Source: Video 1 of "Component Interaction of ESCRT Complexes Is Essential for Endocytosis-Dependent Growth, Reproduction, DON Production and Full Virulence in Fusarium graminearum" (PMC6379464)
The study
ESCRT complexes sort ubiquitinated membrane proteins for delivery to the vacuole. The authors map interactions among ESCRT proteins of this wheat head blight pathogen by yeast two-hybrid, delete ESCRT genes, and tag the proteins with GFP to see where they are in living cells.

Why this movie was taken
It is part of the localization work. FgVps23, an ESCRT-I component, is fused to GFP at its C-terminus, driven by its native promoter, in the FgVPS23 deletion mutant. The cell appears to be a conidium (asexual spore) stained with FM4-64, as in the paper's matching figure; the video caption does not say so. Single panel, confocal overlay: green, FgVps23-GFP; red, FM4-64, a lipophilic dye that enters by endocytosis and can label plasma membrane, septa, endosomes and vacuolar membranes; yellow, overlap of green and red; grey, transmitted light (DIC). Printed clock 0 to 114.807 s; scale bar 10 µm. Some frames are repeats.

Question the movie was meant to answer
Where is FgVps23-GFP in the cell relative to FM4-64-labelled membranes, and does its distribution change over time?

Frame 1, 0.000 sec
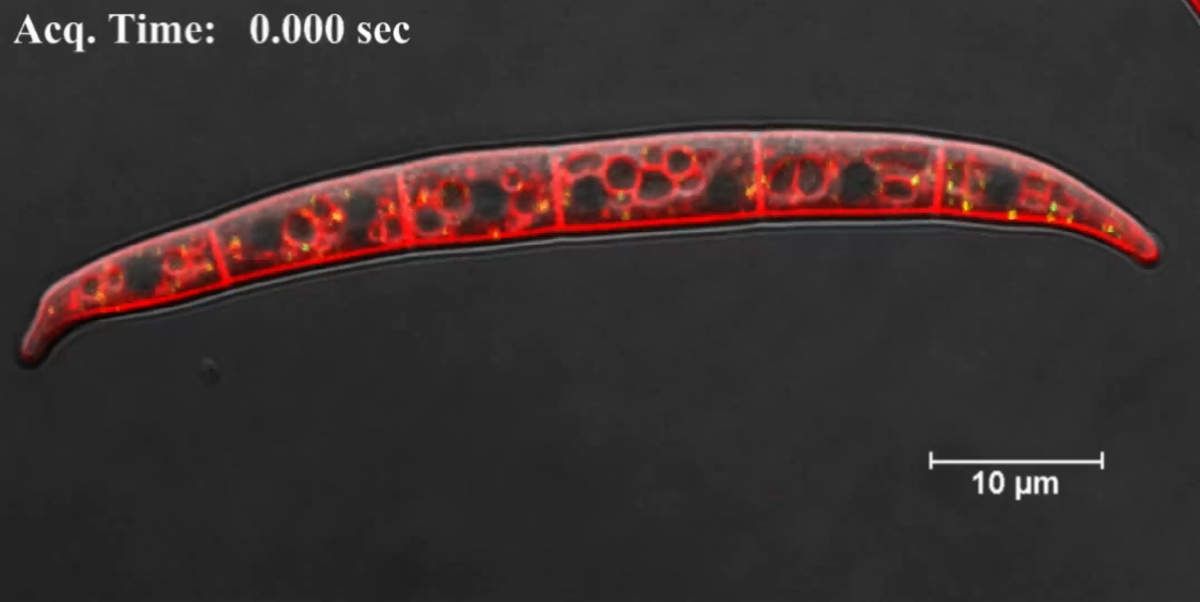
This is a conidium of *Fusarium graminearum*, a sickle-shaped spore divided by five septa into six compartments and showing no germ tube. Each compartment has its own endocytic system: plasma membrane is internalized, passes through endosomes and ends at vacuoles. In yeast and animals, ESCRT-0 gathers ubiquitinated cargo on endosomes, and ESCRT-I, which includes Vps23, binds it and recruits later complexes that bud it into intralumenal vesicles for degradation in the vacuole. The only Vps23 here should be the GFP fusion, expressed at near-native levels, so its position should report where ESCRT-I assembles.

FM4-64 has already travelled the whole route, since it marks the plasma membrane, septa and the rims of clustered round vacuoles with unstained lumens. Endocytic delivery therefore works in this strain. Rounded areas without a stained rim may be nuclei, but nothing here marks nuclei, and the second and fourth compartments each hold two, so lipid bodies remain possible.

FgVps23 is concentrated in small puncta in every compartment, many beside vacuoles and some near the cell edge or septa, rather than along whole vacuolar rims. About 70% lie on strongly FM4-64-stained membrane, nearly twice what the same spots give when displaced by about 1 µm, so crowding alone does not explain the overlap. I take them to be endosomes, which is an inference. Those at the cell edge have another possible identity: in *Aspergillus*, Vps23 is also recruited to pH-signalling foci at the plasma membrane [PMC5026065]. Whether puncta move, and whether they stay with vacuoles, needs the later frames.

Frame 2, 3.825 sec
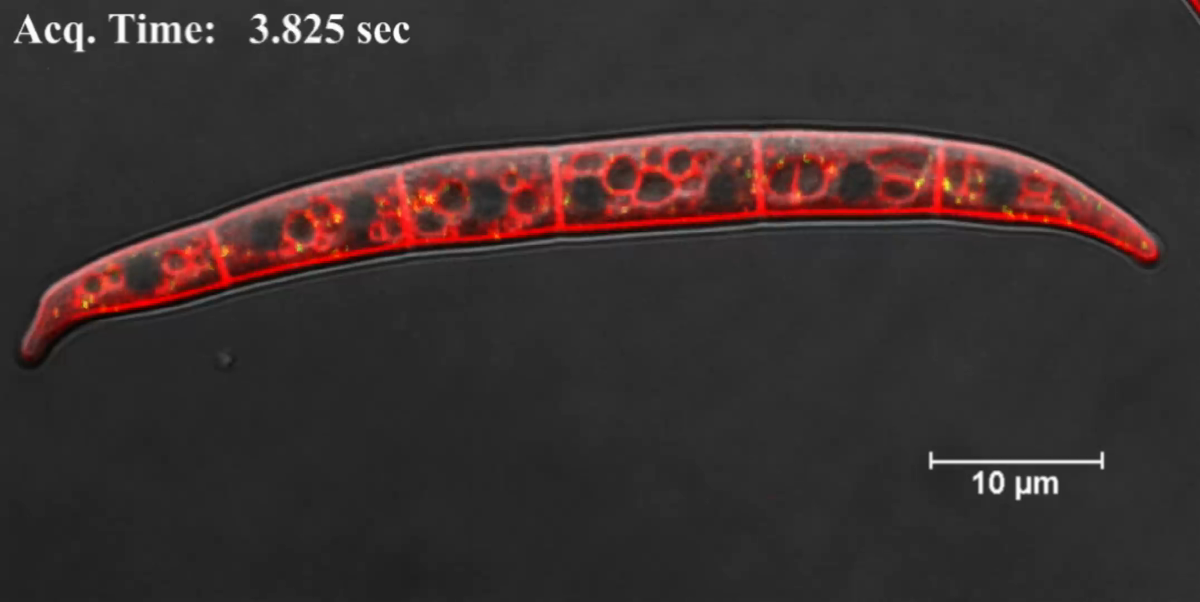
The FgVps23-bearing compartments are rearranging within seconds, while the larger vacuoles mostly hold their places. In the third compartment, the group between its septum with the second compartment and the nearest vacuoles grows and brightens, while a bright cluster beside the opposite septum largely goes. In the end compartment, several strong spots along the plasma membrane give way to weaker ones, but the group beside its septum, already there at 0 s, remains and draws into fewer spots. Other puncta stay put, including one at the third compartment's cell edge and some between a septum and the adjacent probable nucleus in the fourth, so mobility seems mixed.

In *Aspergillus*, motors can carry ESCRT-bearing early endosomes at more than 2 µm/s, fast enough to explain this, whereas brighter, relatively static spots are probably late endosomes [PMC2884189]. Here, diffusion, drift out of the focal plane, or ESCRT-I binding and release could also contribute, and the interval is too long to link individual spots. FgVps23 remains punctate and mostly overlaps FM4-64, with no shift onto whole vacuolar rims.

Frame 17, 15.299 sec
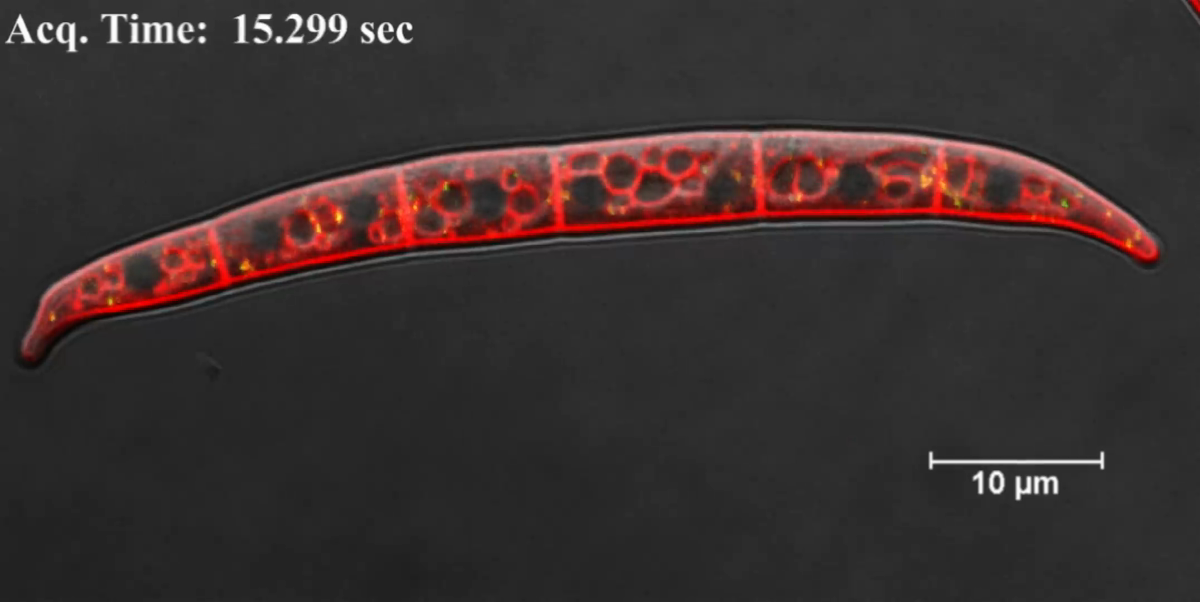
FgVps23 now appears to have two populations: puncta that stay with vacuoles and others that come and go between successive scans, about 4 s apart. In the second compartment, a bright punctum persists against the vacuole cluster throughout, within about 0.2 µm of the same place, even as its neighbours change. That is longer than a chance passing would last and suggests a late endosome held at the vacuole, although repeated binding at one site is possible. By contrast, the third compartment's cluster near its septum with the second disperses by 7.6 s, and a bright spot near the first septum appears only at 15.3 s.

The end compartment's septal spot lasts longer, holding its place from 3.8 to 11.5 s. By 15.3 s it has given way to weaker puncta while a bright group appears across the septum in the fifth compartment. No punctum is caught in between, and transport on each side or focal drift could explain both.

Small, mainly GFP spots now sit on vacuole margins in the third compartment; they may carry little FM4-64, or have moved between channel exposures if these were sequential. Larger vacuoles barely move, and FgVps23 still does not spread around their rims.

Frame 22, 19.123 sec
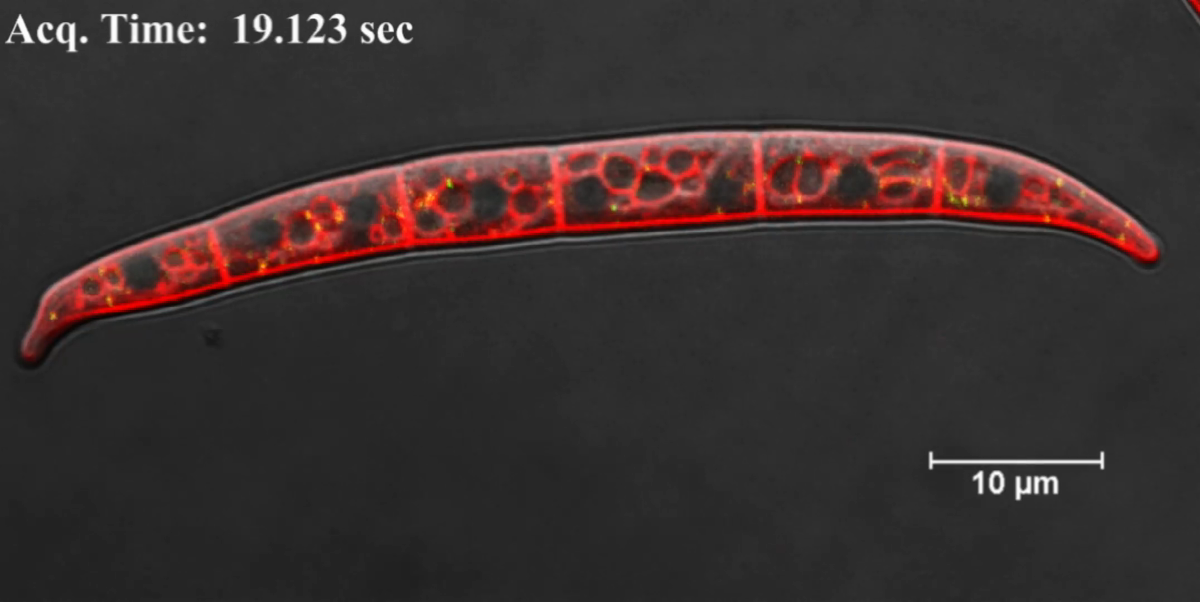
FgVps23 puncta keep returning to the same kinds of site, beside septa and against vacuoles, though most spots at the septa change from one scan to the next. In the third compartment, a cluster forms again between the septum and the nearest vacuoles, where one had dispersed by 7.6 s; the end compartment likewise regains a group beside its septum, while the neighbouring compartment's group across that septum fades. Nothing shows puncta crossing the septal pore. Recurrence probably means endosomes revisit or cycle through focus in these crowded pockets.

In the second compartment, the bright spot near the first septum is replaced by one about 1 µm farther in. If it is the same endosome, its net speed is only about 0.3 µm/s, compatible with slow or intermittent transport, or with diffusion.

The vacuole-associated punctum there remains in place but is dimmer, which supports tethering, while ESCRT-I release or focal drift could explain the dimming. Larger vacuoles barely shift, and their rims gain no FgVps23.

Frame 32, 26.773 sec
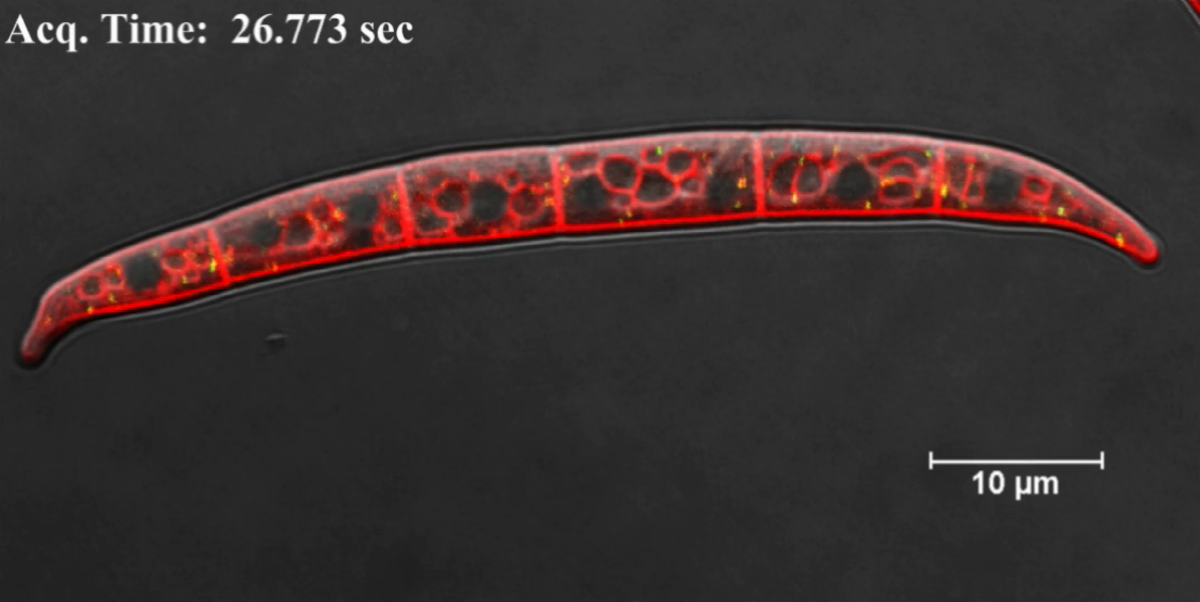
FgVps23 endosomes keep trading places around septa while a few stay docked. In the third compartment, the septum-side cluster has mostly dispersed by 22.9 s and is nearly gone now, its second dispersal. Across that septum, a bright punctum appears in the second compartment at 22.9 s and then weakens. The timing alone does not show passage through the pore. Another punctum brightens against the first compartment's face of the first septum at 26.8 s.

Some septal visits span more than one scan: signal beside the end compartment's septum, and in the fourth compartment beside its far septum, stays bright from 22.9 to 26.8 s. These endosomes may pause there, although replacement by similar ones between scans would look the same. The second compartment's vacuole-associated punctum is still at its site but is at its dimmest so far, which fits a held late endosome whose focus or ESCRT-I load varies.

Because sites brighten and fade independently, a whole-cell focus shift is unlikely to explain everything, though individual endosomes can leave the plane. Larger vacuoles largely hold position, and FgVps23 stays punctate, with no whole-rim labelling.

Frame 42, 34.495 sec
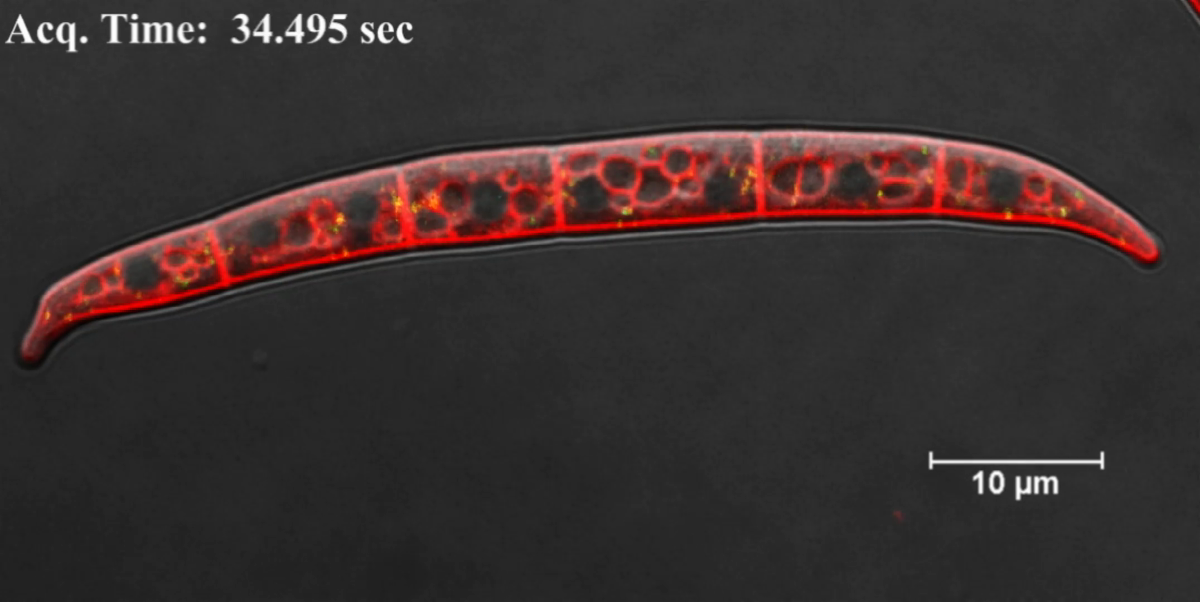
The third compartment gathers FgVps23 endosomes beside its septum for a third time: a small punctum appears there at 30.6 s and becomes a cluster against the nearest vacuole by 34.5 s. Signal also strengthens on the second compartment's side of that septum, so both sides fill together, showing no direction of transfer. At the first septum, a bright punctum disappears from the first compartment as signal brightens in the second. Passage through the pore is possible, but weaker signal was already there.

The second compartment's vacuole-associated punctum brightens again near its old position, so its earlier dimming was not lasting loss. Probably this late endosome stays held while its focus or ESCRT-I load varies. The end compartment loses its septal group but keeps puncta along the plasma membrane.

Vacuole profiles in the fifth compartment have changed shape, through remodelling or a slightly different optical section. FgVps23 still does not outline vacuole rims.

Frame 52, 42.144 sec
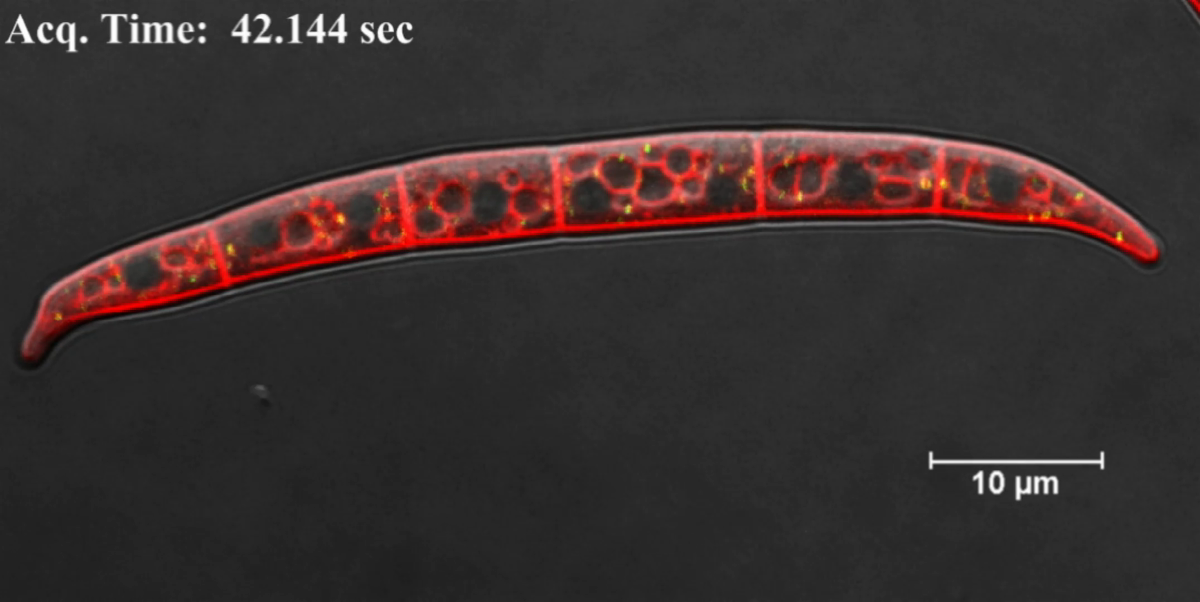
The third compartment's septum-side cluster goes through its third gathering and dispersal: it is still bright and compact against the nearest vacuole at 38.3 s, then almost gone at 42.1 s. FM4-64 and FgVps23 signals disappear from this pocket together, so the endosomes themselves probably left it or the focal plane. ESCRT-I release alone should have left stained membranes behind. Vacuole rims beside the pocket stay visible, although slight shape changes leave a small focus shift possible.

The second compartment's side of that septum has already weakened by 38.3 s, so the two sides do not empty together. Meanwhile, endosomes collect beside the fifth compartment's far septum at 38.3 s and remain there at 42.1 s, when signal also lies at the septum's opposite face, without showing passage.

The second compartment's vacuole-associated punctum stays throughout, as does one between the fourth compartment's vacuoles and cell edge, strengthening the case for a held population. Vacuole rims still gain no continuous FgVps23.

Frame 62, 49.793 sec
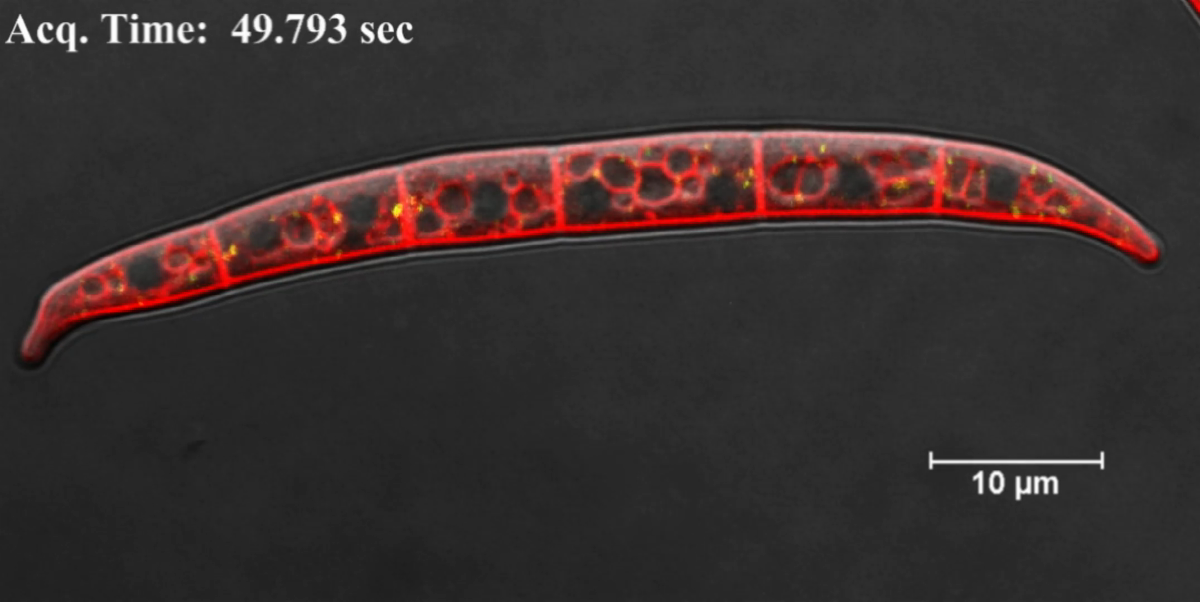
FgVps23 endosomes gather again around the septum between the second and third compartments, this time most strongly on the second compartment's side. At 46.0 s a bright punctum lies between vacuoles in the third compartment. By 49.8 s it has gone, smaller puncta lie nearer the septum, and a large bright cluster has appeared across it. This order would fit passage through the septal pore, and the gap of roughly 2 µm could be covered in one interval. However, weaker puncta were already on the second compartment's side and could have merged or crowded there instead.

The fifth compartment's group beside its far septum condenses into one bright spot at 46.0 s, then breaks into faint signal by 49.8 s, so endosomes may briefly cluster before dispersing or leaving focus. The second compartment's vacuole-associated punctum persists through both phases, while the fourth compartment's edge punctum is dimmer. FgVps23 stays punctate and mostly overlaps FM4-64, leaving vacuole rims without continuous signal.

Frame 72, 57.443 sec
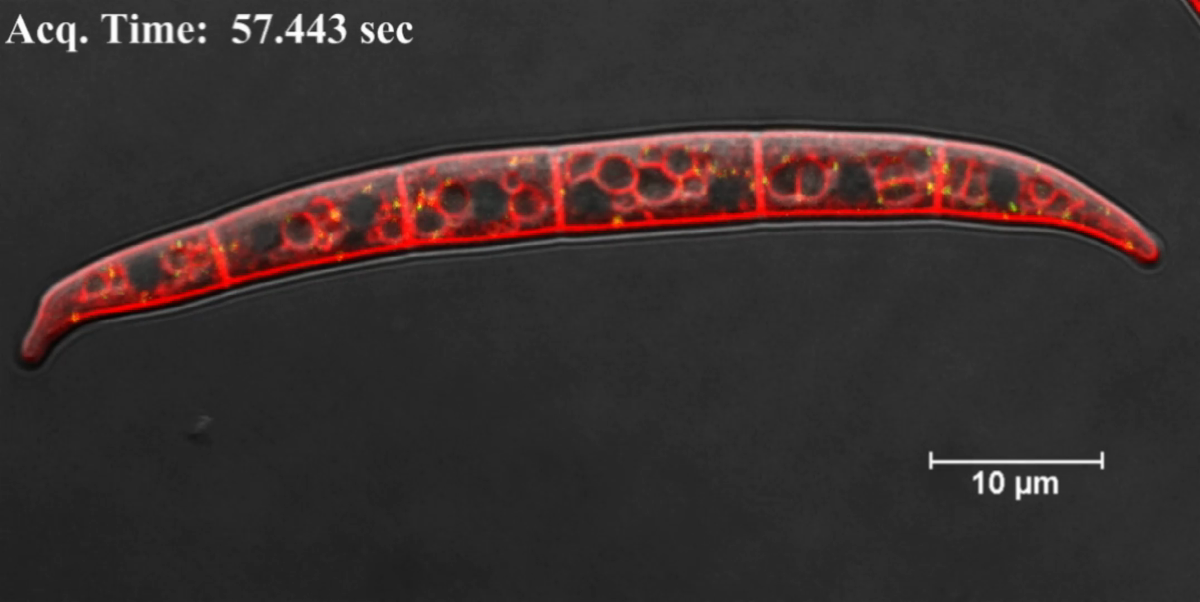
FgVps23 endosomes shift their balance across the septum between the second and third compartments again, this time toward the third. The second compartment's cluster tightens into a compact bright spot at 53.6 s, while signal on the third compartment's side is weak. By 57.4 s that spot has shrunk to faint puncta, and several puncta lie between the septum and the third compartment's nearest vacuoles. This is the reverse of the order seen at 46.0-49.8 s, so any exchange through the pore would have to run both ways. Separate gathering on each side explains it equally well, since no punctum is caught inside the septum.

The second compartment's vacuole-associated punctum outlasts this turnover, while the one beside the first septum fades, again separating held from transient endosomes. In the third compartment, a punctum appears near the plasma membrane at 53.6 s and remains nearby at 57.4 s, perhaps pausing there. Larger vacuoles mostly hold position, and their rims still gain no continuous FgVps23.

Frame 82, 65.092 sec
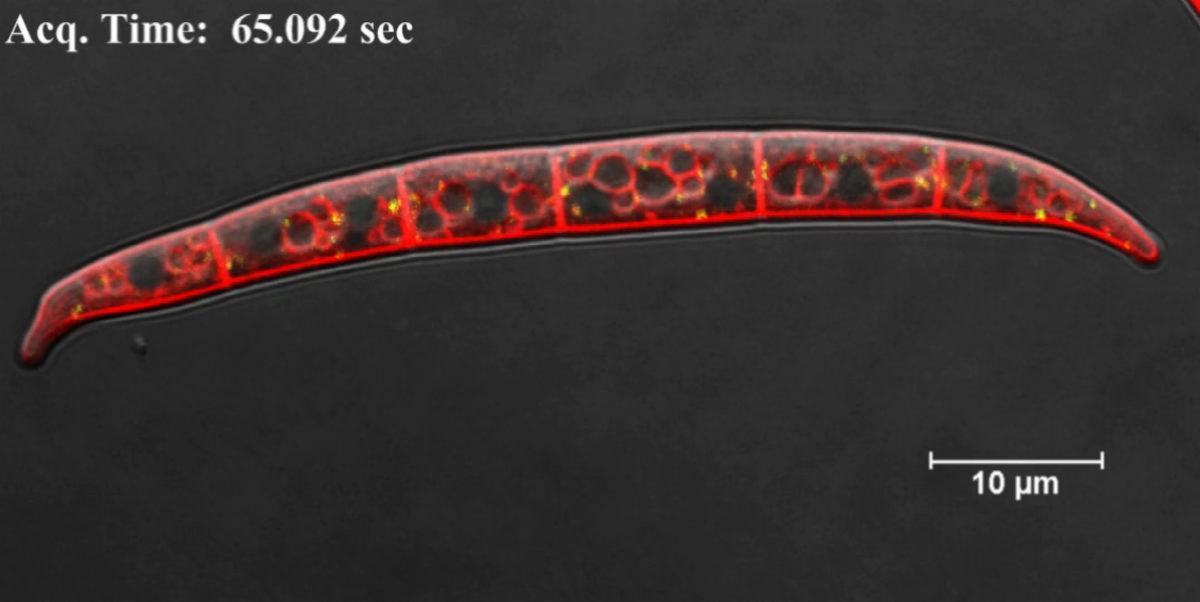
The fourth compartment now gathers FgVps23 endosomes beside its near septum, a pocket that had held only faint signal. A large cluster appears there at 61.3 s, between septum and probable nucleus; by 65.1 s it is more compact against the septum, with another group beside the nucleus. The bright punctum at this compartment's plasma membrane has largely gone by 61.3 s. It could have covered the roughly 3 µm at about 0.7 µm/s, within the range of motor transport, but the gap hides its path and one punctum may not account for the whole cluster.

Between the second and third compartments, the balance swings back toward the second: its cluster builds over both scans as the third's puncta fade. Exchange through the pore remains unproven.

The third compartment's plasma-membrane punctum dims, then vanishes, so its pause was temporary. The second compartment keeps signal against its vacuoles, consistent with docking. Larger vacuoles barely move, and FgVps23 stays punctate without outlining them.

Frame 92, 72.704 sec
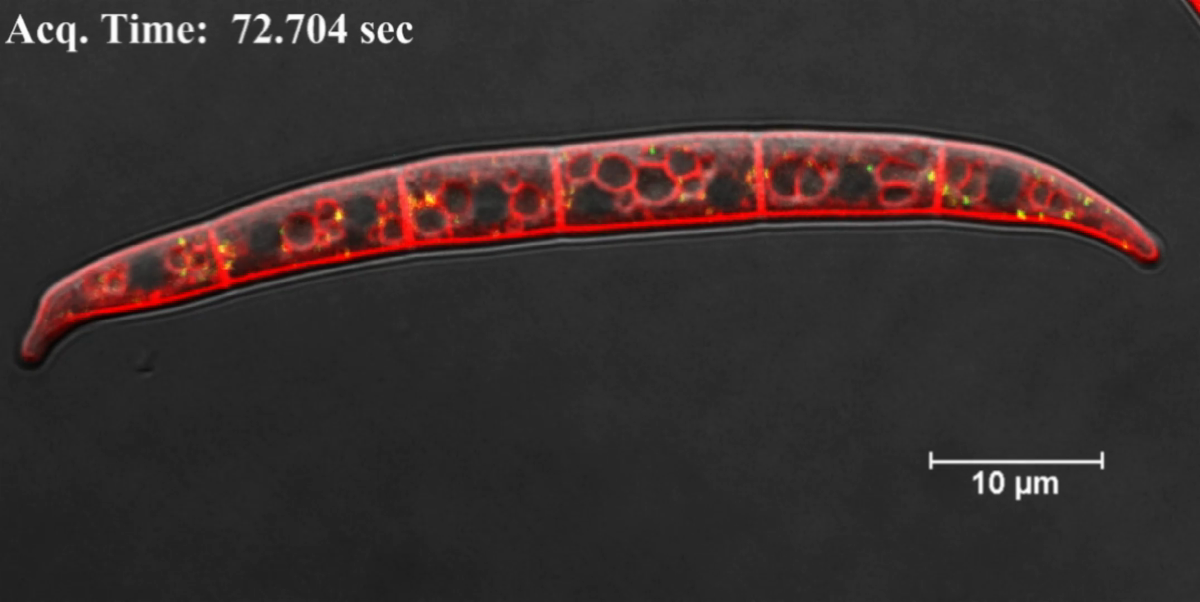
FgVps23 endosomes shift back to the third compartment's side of its septum with the second, and this time an intermediate stage is visible. The second compartment's compact cluster loosens into small puncta by 68.9 s, when several also lie across the septum. By 72.7 s its side is nearly empty and a bright cluster sits against the third compartment's nearest vacuole. Loss on one side with gain on the other fits pore exchange, but separate dispersal and gathering would look the same.

At the first septum, a spray of puncta appears on both faces at once by 68.9 s, then becomes fewer, brighter spots on the second compartment's side, suggesting endosomes crowd or cluster there. A cluster at the fifth compartment's far septum peaks at 68.9 s and shrinks to a single bright punctum by 72.7 s, while the fourth compartment's near-septum group fades to faint puncta, so the pockets cycle out of step.

The second compartment's vacuole-associated punctum persists beside this turnover, further supporting docking. Vacuole rims remain without continuous FgVps23.

